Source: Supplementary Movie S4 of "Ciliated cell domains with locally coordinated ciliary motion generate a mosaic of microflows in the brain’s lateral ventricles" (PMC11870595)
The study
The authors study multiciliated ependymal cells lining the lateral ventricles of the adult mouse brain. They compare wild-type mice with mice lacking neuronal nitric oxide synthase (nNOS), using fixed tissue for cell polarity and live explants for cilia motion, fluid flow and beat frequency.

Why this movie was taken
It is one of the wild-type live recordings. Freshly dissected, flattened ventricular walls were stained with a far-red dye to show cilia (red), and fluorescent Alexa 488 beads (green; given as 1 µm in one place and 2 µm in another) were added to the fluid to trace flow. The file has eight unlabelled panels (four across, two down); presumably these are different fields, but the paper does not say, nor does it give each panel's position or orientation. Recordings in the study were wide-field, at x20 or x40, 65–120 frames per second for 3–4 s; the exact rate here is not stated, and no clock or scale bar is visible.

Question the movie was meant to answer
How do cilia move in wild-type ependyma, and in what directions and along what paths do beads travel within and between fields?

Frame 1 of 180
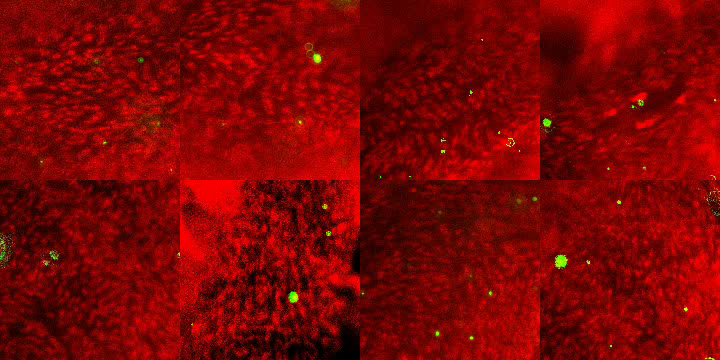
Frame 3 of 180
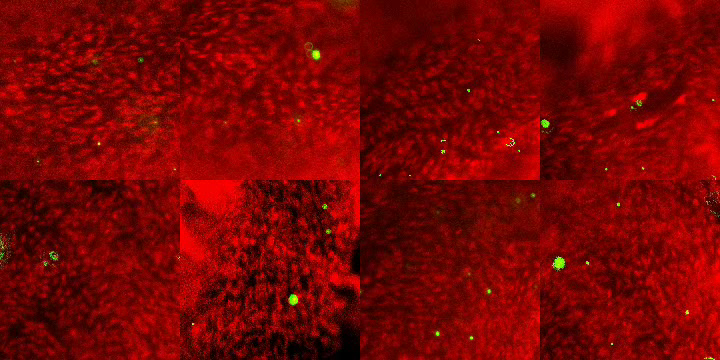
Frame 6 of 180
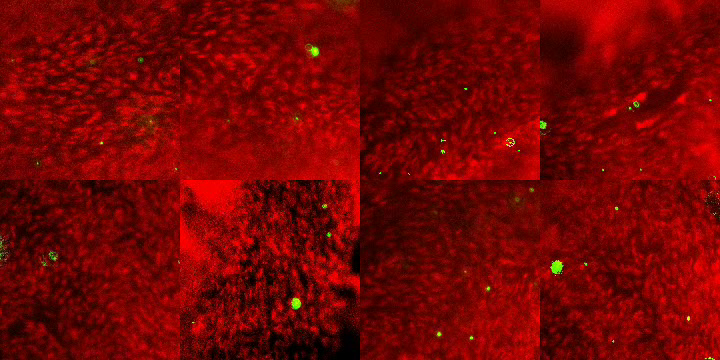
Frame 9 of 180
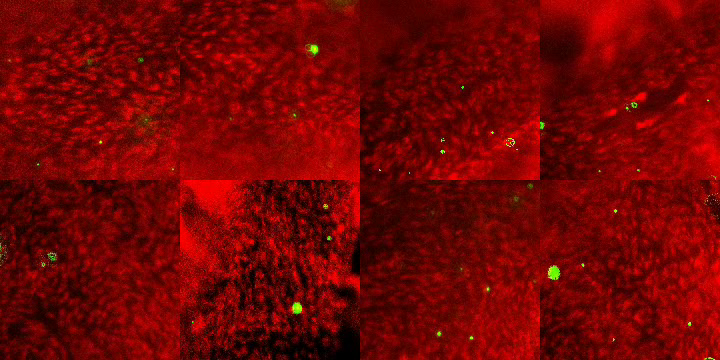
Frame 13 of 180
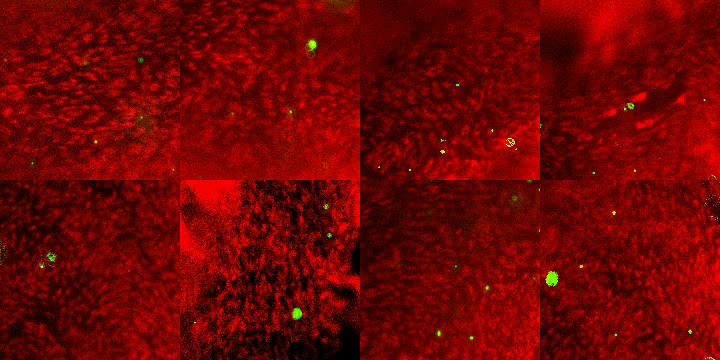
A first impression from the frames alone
Large beads change focus faster than single microspheres should sink. Seen: in the first lower-row field, one large bead goes from ring to compact to haloed early on, and the central bead repeats the sequence at about 98-175. In the second top-row and far-end top-row fields, large beads go from compact to haloed. Established knowledge: by Stokes' law a single 2 µm polystyrene-like bead in water sinks only about 0.1 µm per second, well under a micrometre in a recording this short. Inference: if these are single beads, vertical fluid motion rather than sinking moved them. The repeated order suggests one preferred vertical direction, although image shape alone does not say which. Large clumps would sink faster and are the main alternative. This weakens the 'sinking' option left open in the notes.

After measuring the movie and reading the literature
Large particles change focus too fast for sinking
In a film of beating brain cilia, large fluorescent particles move in and out of focus faster than sinking should allow, and for one of the four particles measured the evidence suggests it is being carried away from the ciliated wall, though no film without beating cilia exists to prove that cilia are the cause.

Two tests that would settle this cannot be run on these files: a focal stack turning blur into height, and the same particles over arrested cilia. Vertical direction, and the part played by cilia, are therefore inferred.

Ependymal cilia sweep cerebrospinal fluid along the ventricular wall, and the flow is usually mapped in the plane. The first reader noticed large green particles changing from rings to compact to haloed spots and argued that single beads could not sink so fast.

The observation holds: four of four named large particles change focus. Stuck particles and cilia do not, so the microscope did not drift. The clearest particle, in the second upper field, grows a halo from about 9 to 23 pixels in radius while a sharp spot passes close by; they must differ in height.

The interpretation is half right. The objects are not single beads: this one carries at least about nineteen times the light of a small spot. Yet its focus change needs roughly 9-49 micrometres per second, while a solid plastic sphere of its apparent size sinks at about 3. Fluid motion is the better account for this one particle and likely for two others; the far-end particle could be a sinking clump.

Direction is arguable in the one field. Rings sit still until one is freed and sharpens, so rings are probably on the tissue side, and a strong halo with sharp cilia leaves room only on the fluid side. Bead paths converge around this particle (-0.0084 per frame) and diverge at two sites in the same field where beads sharpen, as volume conservation would predict. But the evidence is weak: windows as convergent make up 9 of 43, and the other two fields show no clear convergence overall.

A single preferred direction is contradicted: the first far-end particle returns to a ring, a small bead sharpens while its large neighbour blurs, and a knockout particle runs from halo to compact. In the only independent movie measured, 5 of 22 moving tracks broadened and 6 narrowed, with 0 of 12 fixed changing; it is from knockout mice, so nothing here is specific to genotype. Chamber currents remain possible.

The paper describes flow in the plane only, and Figure 4D-E shows the blurred particles without comment. The nearest paper, on nasal cilia, measured small perpendicular bead velocities, equal in both directions, and simulation predicts upward transport. This is a new case of a known kind: a warning that planar tracks mix heights, and a tentative lead on upwelling.

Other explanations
1. Sinking of single beads: excluded by rate (0.12-0.16 um/s) and by size. <2%.
2. Sinking of large dense clumps or debris: fits the size; too slow for R1C2 by about 3 times or more if polystyrene, and probably the wrong sign; a denser or larger object could match the rate. Not excluded for the R1C4 second particle (4-19 um/s needed). About 12% for R1C2, higher for R1C4.
3. Bulk chamber currents (loading, evaporation, warming) rather than cilia: not excluded, no arrested-cilia control. About 15-20% as main cause of vertical fluid motion.
4. Sliding along tilted or folded tissue: possible in R1C4, where relief is visible, and for bead A; disfavoured for R1C2 and bead B. About 8%.
5. Focus or stage drift: fixed particles and cilia unchanged. <2%.
6. Clipping or background subtraction: alters mottling and radius in R2C1 and R1C4, cannot make the smooth 9 to 23 px expansion in R1C2. <3%.
7. The first reader's 'one preferred vertical direction': contradicted by the R1C4 first particle (reverses), R1C2 small bead and KO S5 particle.

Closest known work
Nearest: PMC5510807 (opened), side-view bead tracking at human nasal ciliated edges. Same: a component of bead motion perpendicular to the ciliated surface is measured, up and down equally often (98 vs 97 beads). Differs: only 4% of 195 beads exceed 25% of the parallel component; airway, straight tracks selected. Left as new: a case in mouse ependyma, seen by defocus, with a possibly larger perpendicular part (uncalibrated).
PMC12779159 (opened): 3D simulation in which cilia clusters lift particles and mix vertically; no ependyma, no measurement.
PMC7017332 (opened): review noting that tracking in opened ventricles does not give the volumetric flow.
PMC10442439 (opened): 2 um beads near ependymal explants, speed against height 10-200 um; no vertical velocity in passages read.
PMC7731788 (opened): OCT of circulating flow in Xenopus ventricles, sagittal plane.
PMC7200650 (abstract only): ciliary vortices mixing the boundary layer over coral.

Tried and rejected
Focus drift (fixed particles, red sharpness): rejected. Blur broadening/narrowing as a direction count: rejected, the sequence passes through focus. Integrated flux as height: rejected where clipped or mottled. S2/S3 in media-3 as repeats: rejected, same recordings. Divergence as strong proof of upwelling: weakened by the base-rate test: 25 of 43 windows negative, 9 of 43 at least as negative as -0.0084; R2C1 local value -0.0089 (6 tracks) vanishes over the whole panel (-0.0007). R1C4 local value (-0.0039, 4 tracks) likewise. Arrested-cilia control and focal-stack calibration: could not be run.

